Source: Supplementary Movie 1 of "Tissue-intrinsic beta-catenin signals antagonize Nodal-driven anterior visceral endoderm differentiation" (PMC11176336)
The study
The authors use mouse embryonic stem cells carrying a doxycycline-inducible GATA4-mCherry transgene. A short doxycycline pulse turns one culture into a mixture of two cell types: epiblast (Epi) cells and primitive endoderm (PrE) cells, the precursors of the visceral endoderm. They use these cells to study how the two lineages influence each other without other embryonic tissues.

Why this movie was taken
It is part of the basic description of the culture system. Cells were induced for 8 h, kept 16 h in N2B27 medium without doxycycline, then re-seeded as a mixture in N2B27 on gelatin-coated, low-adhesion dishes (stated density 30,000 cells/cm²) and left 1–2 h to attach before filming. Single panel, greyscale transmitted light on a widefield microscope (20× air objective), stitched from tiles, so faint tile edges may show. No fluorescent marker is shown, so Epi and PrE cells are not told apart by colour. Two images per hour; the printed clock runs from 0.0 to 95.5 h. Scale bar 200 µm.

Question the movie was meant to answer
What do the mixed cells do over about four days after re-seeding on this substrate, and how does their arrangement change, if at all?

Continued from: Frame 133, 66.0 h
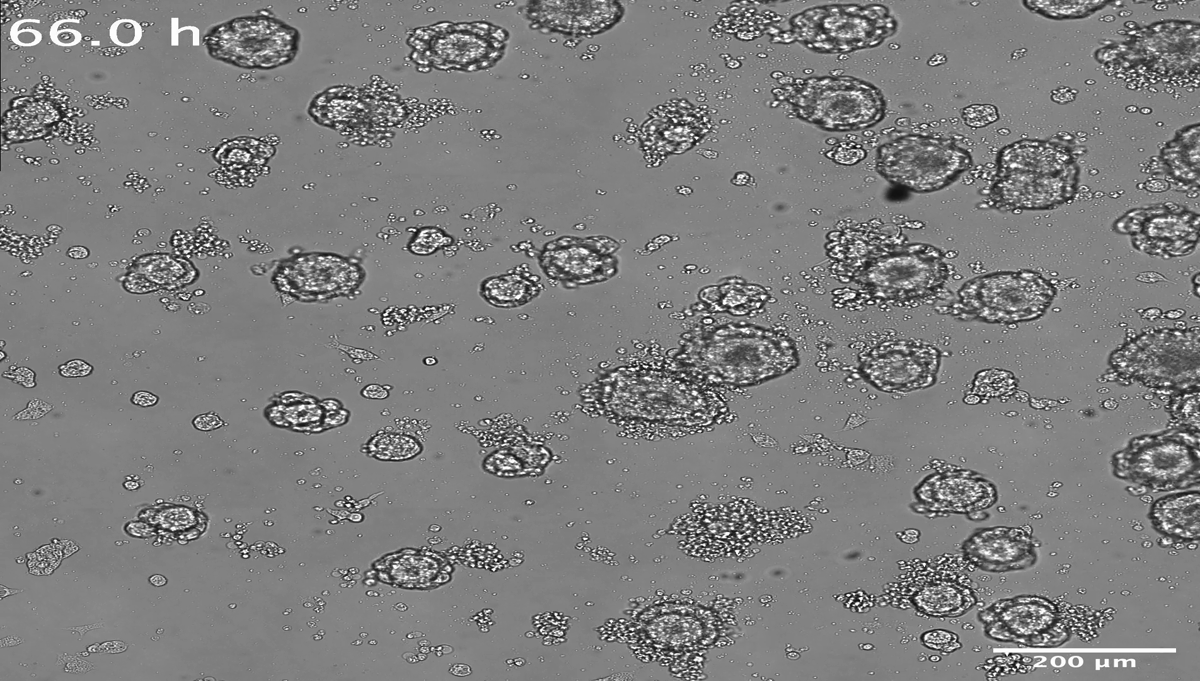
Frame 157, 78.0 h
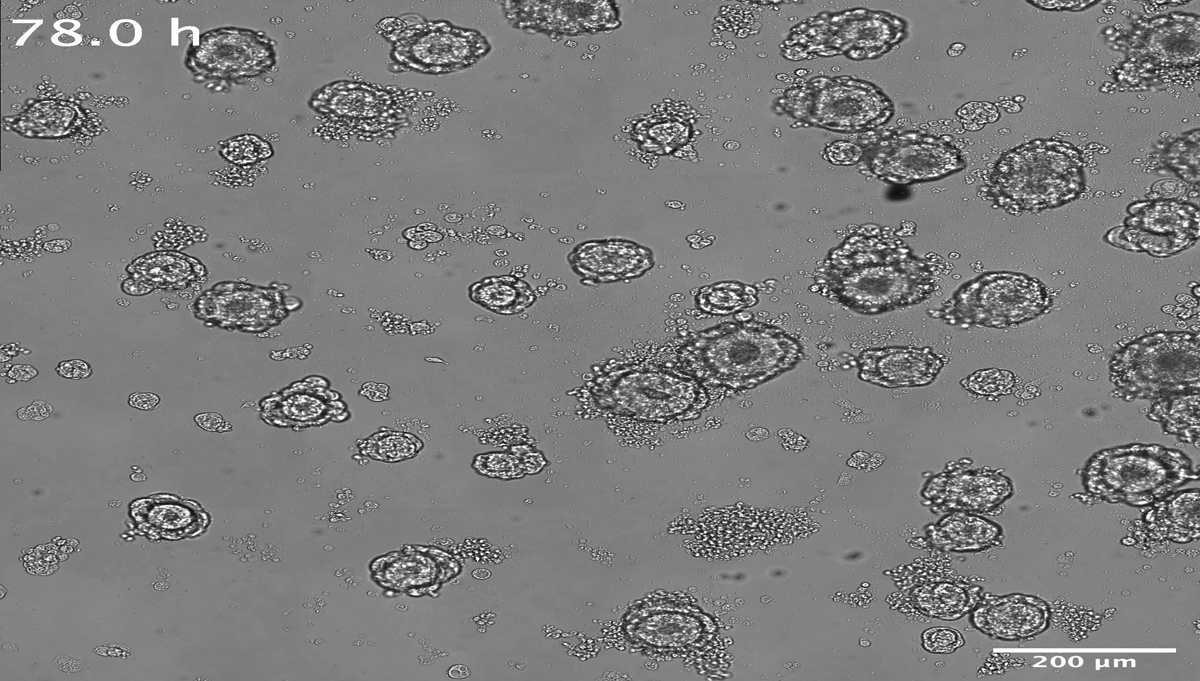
The surviving aggregates are consolidating a layered architecture rather than growing much. Several smaller ones that were lobed or debris-laden, including two in the sparse region, now show a smooth rim, an inner cell mass and a central focus. The layering persists in large aggregates as they shift position, which favours real organisation over edge optics. PrE epithelium around polarising Epi remains probable but unproven. In the left-hand central aggregate the focus sharpens into a dark, well-bounded slit by 75-78 h, the best candidate so far for a narrow lumen. In embryos, basement-membrane integrin signalling, not cell death, turns the epiblast into a rosette that then opens a lumen (PMC3991392). Most other foci remain diffuse, so thick centres or dying cores are still possible.

Fusion stays selective. A two-lobed aggregate loses its internal cleft between about 72 and 78 h and rounds up, whereas the two large central aggregates still keep their boundary, perhaps because established outer layers resist merging. At 74-78 h one large aggregate shifts against its ragged neighbour, which becomes a beaded cap, so such clusters are not always left outside; true incorporation is unclear. Elsewhere a small compact body falls apart, the collapsed heap does not recover, and flat cells between aggregates become scarcer, probably rounding up, joining clusters or dying.

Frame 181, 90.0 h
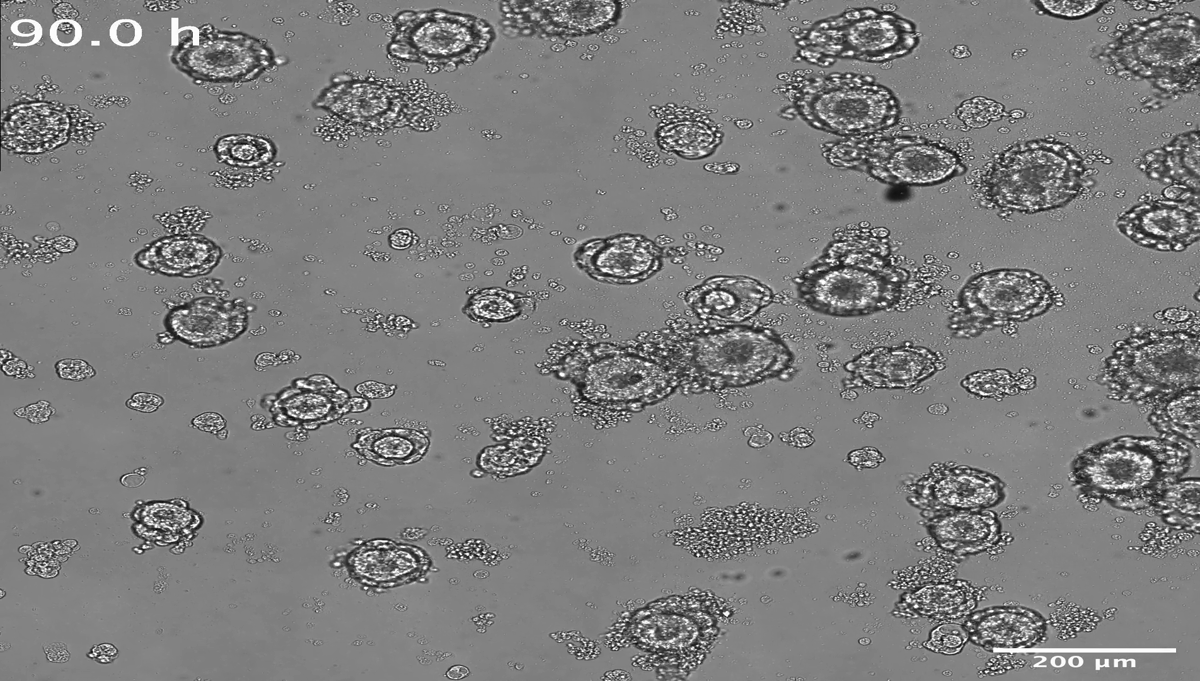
The outer and inner layers are now physically separating in at least one aggregate, the strongest evidence so far for two distinct tissues. In the small aggregate above the right-hand central one, a pale space opens from about 84 h and enlarges: the outer wall expands from about 65 x 55 µm at 78 h to 95 x 75 µm at 90 h, while the compact inner mass stays roughly 35-40 µm wide and is left to one side. Ion and water transport by the outer epithelium probably fills this space. PrE-derived endoderm around Epi fits: in a stained aggregate from the same study, GATA6-positive outer cells in places seem to stand off a laminin sheet that stays on the POU5F1-positive inner mass. Lineage is still unmarked here.

A tiny body in the sparse region becomes a hollow, thin-walled vesicle, growing from about 23 to 31 µm. It may be a fluid-secreting cyst without an Epi core, or just a swelling, dying cell.

A nearby aggregate also shows a clearer rim around its inner mass from about 84 h, and the left-hand central one rounds its core around a small, dark focus while staying distinct from its partner. Layering blurs in two sparse-region aggregates, through turning or cell loss. The ragged cap remains outside its large neighbour, arguing against incorporation so far.

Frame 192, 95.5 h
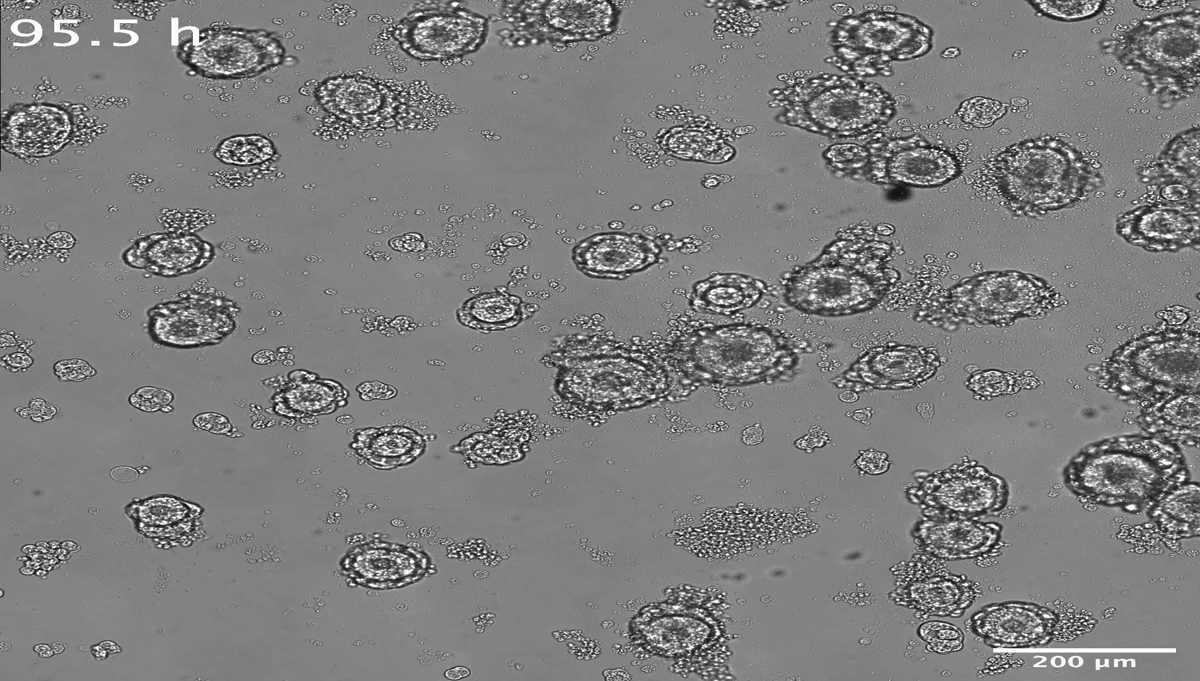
The aggregates end the movie in a layered but mechanically dynamic state: the outer layer can separate from the core and close back onto it. In the small aggregate above the right-hand central one, the wall shrinks from about 95 x 75 µm at 91 h to 73 x 62 µm by 92.5 h, leaving a compact oval with a more centred core inside a rim, then begins to widen again from about 94 h. Fluid leaking through the thin wall, or its contraction, followed by refilling could explain this, though turning may contribute. The core keeps its integrity throughout, so two layers remain the best reading. The hollow vesicle in the sparse region goes on swelling, to about 35 µm.

Other aggregates gain clearer rims, including a small one left of the central pair, while one to the right becomes elongated and ragged as it sheds cells. A small, capped aggregate below the central pair also loses its smooth outline, so viability still varies. The central pair keeps its boundary.

Over four days, the mixed cells spread, compacted and often became concentric aggregates. Lineage is unmarked here, but a stained aggregate in the same study has GATA6-positive cells outside, a laminin sheet, and POU5F1-positive nuclei set radially around a nearly nucleus-free centre. The rims and cores seen here are therefore very probably PrE-derived endoderm around polarised Epi.

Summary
The mixed Epi and PrE cells balance grip on the gelatin against adhesion to each other, and the balance shifts over four days. At 0 h the cells are round singles, chains and loose clusters. After brief bunching, they spread, and by 13 h form flat, cohesive colonies, probably through integrin adhesion. From about 15 h colonies lose their anchors and round up one by one, probably through cadherin-linked actomyosin contraction; most are thick aggregates by 37 h, and the last large one withdraws its anchors by about 53 h, still elongated. Growth and some fusion continue, but from about 41 h many cells are shed, probably dying, and weak aggregates collapse. Some aggregates travel 150 µm or more.

Rims appear at 47-49 h, and by 66 h several aggregates have a rim, an inner mass and often a central focus, a pattern more widespread at 95.5 h. In related cultures, PrE-derived laminin helps Epi cells polarise beneath an endoderm layer, and blocking apoptosis does not prevent the lumen (PMC9534490). That very probably explains the layering, but lineage is unmarked here.

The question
The cells do not stay as a mixed sheet: they attach and spread (13 h), contract into three-dimensional aggregates (mostly by 37 h), and many aggregates then become concentric (first hints at 49 h, clearer at 66 h, widespread at 95.5 h). Aggregates vary in size, and some only shed cells or disintegrate.

The movie answers the question partly. The change from scattered cells to layered aggregates is clear, but neither lineage is marked, so sorting itself is not seen. The same study's light-sheet movies supply the identities for a stained aggregate: GATA6-positive cells outside, a laminin sheet, and POU5F1-positive nuclei arranged radially inside. When and how cells reach those positions is not shown; in embryoid bodies, differentiated endoderm cells sort to the surface whatever their cadherin adhesion, probably because they can polarise there (PMC3925315).

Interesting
1. Fusion is selective and slow. A necked pair shares one outline by about 49 h but loses its internal cleft only between 72 and 78 h, whereas the two large central aggregates touch from about 43 h and keep a boundary to 95.5 h. An established outer layer or basement membrane may block merging. The boundary is clear, its cause a guess; pair aggregates of different ages, with laminin staining or PrE depletion.

2. One small aggregate opens a pale space between wall and core from about 84 h, which collapses between 91 and 92.5 h and starts to reopen from about 94 h. This could be cycles of fluid pumping and leakage or wall contraction. Moderate confidence, from one case, since turning could contribute; test with confocal imaging, a fluid tracer and ion-transport inhibitors.

3. Survival diverges: one aggregate is a heap of loose cells from about 60 h while others persist. Size, lineage ratio or survival signals may decide; stem cell aggregates lacking PrE are reported not to proliferate in minimal medium (PMC9534490). The collapse is clear, the cause unknown; track lasting lineage reporters (GATA6 and POU5F1, since the GATA4-mCherry pulse is transient) and a caspase reporter from seeding, varying the Epi:PrE ratio and aggregate size.

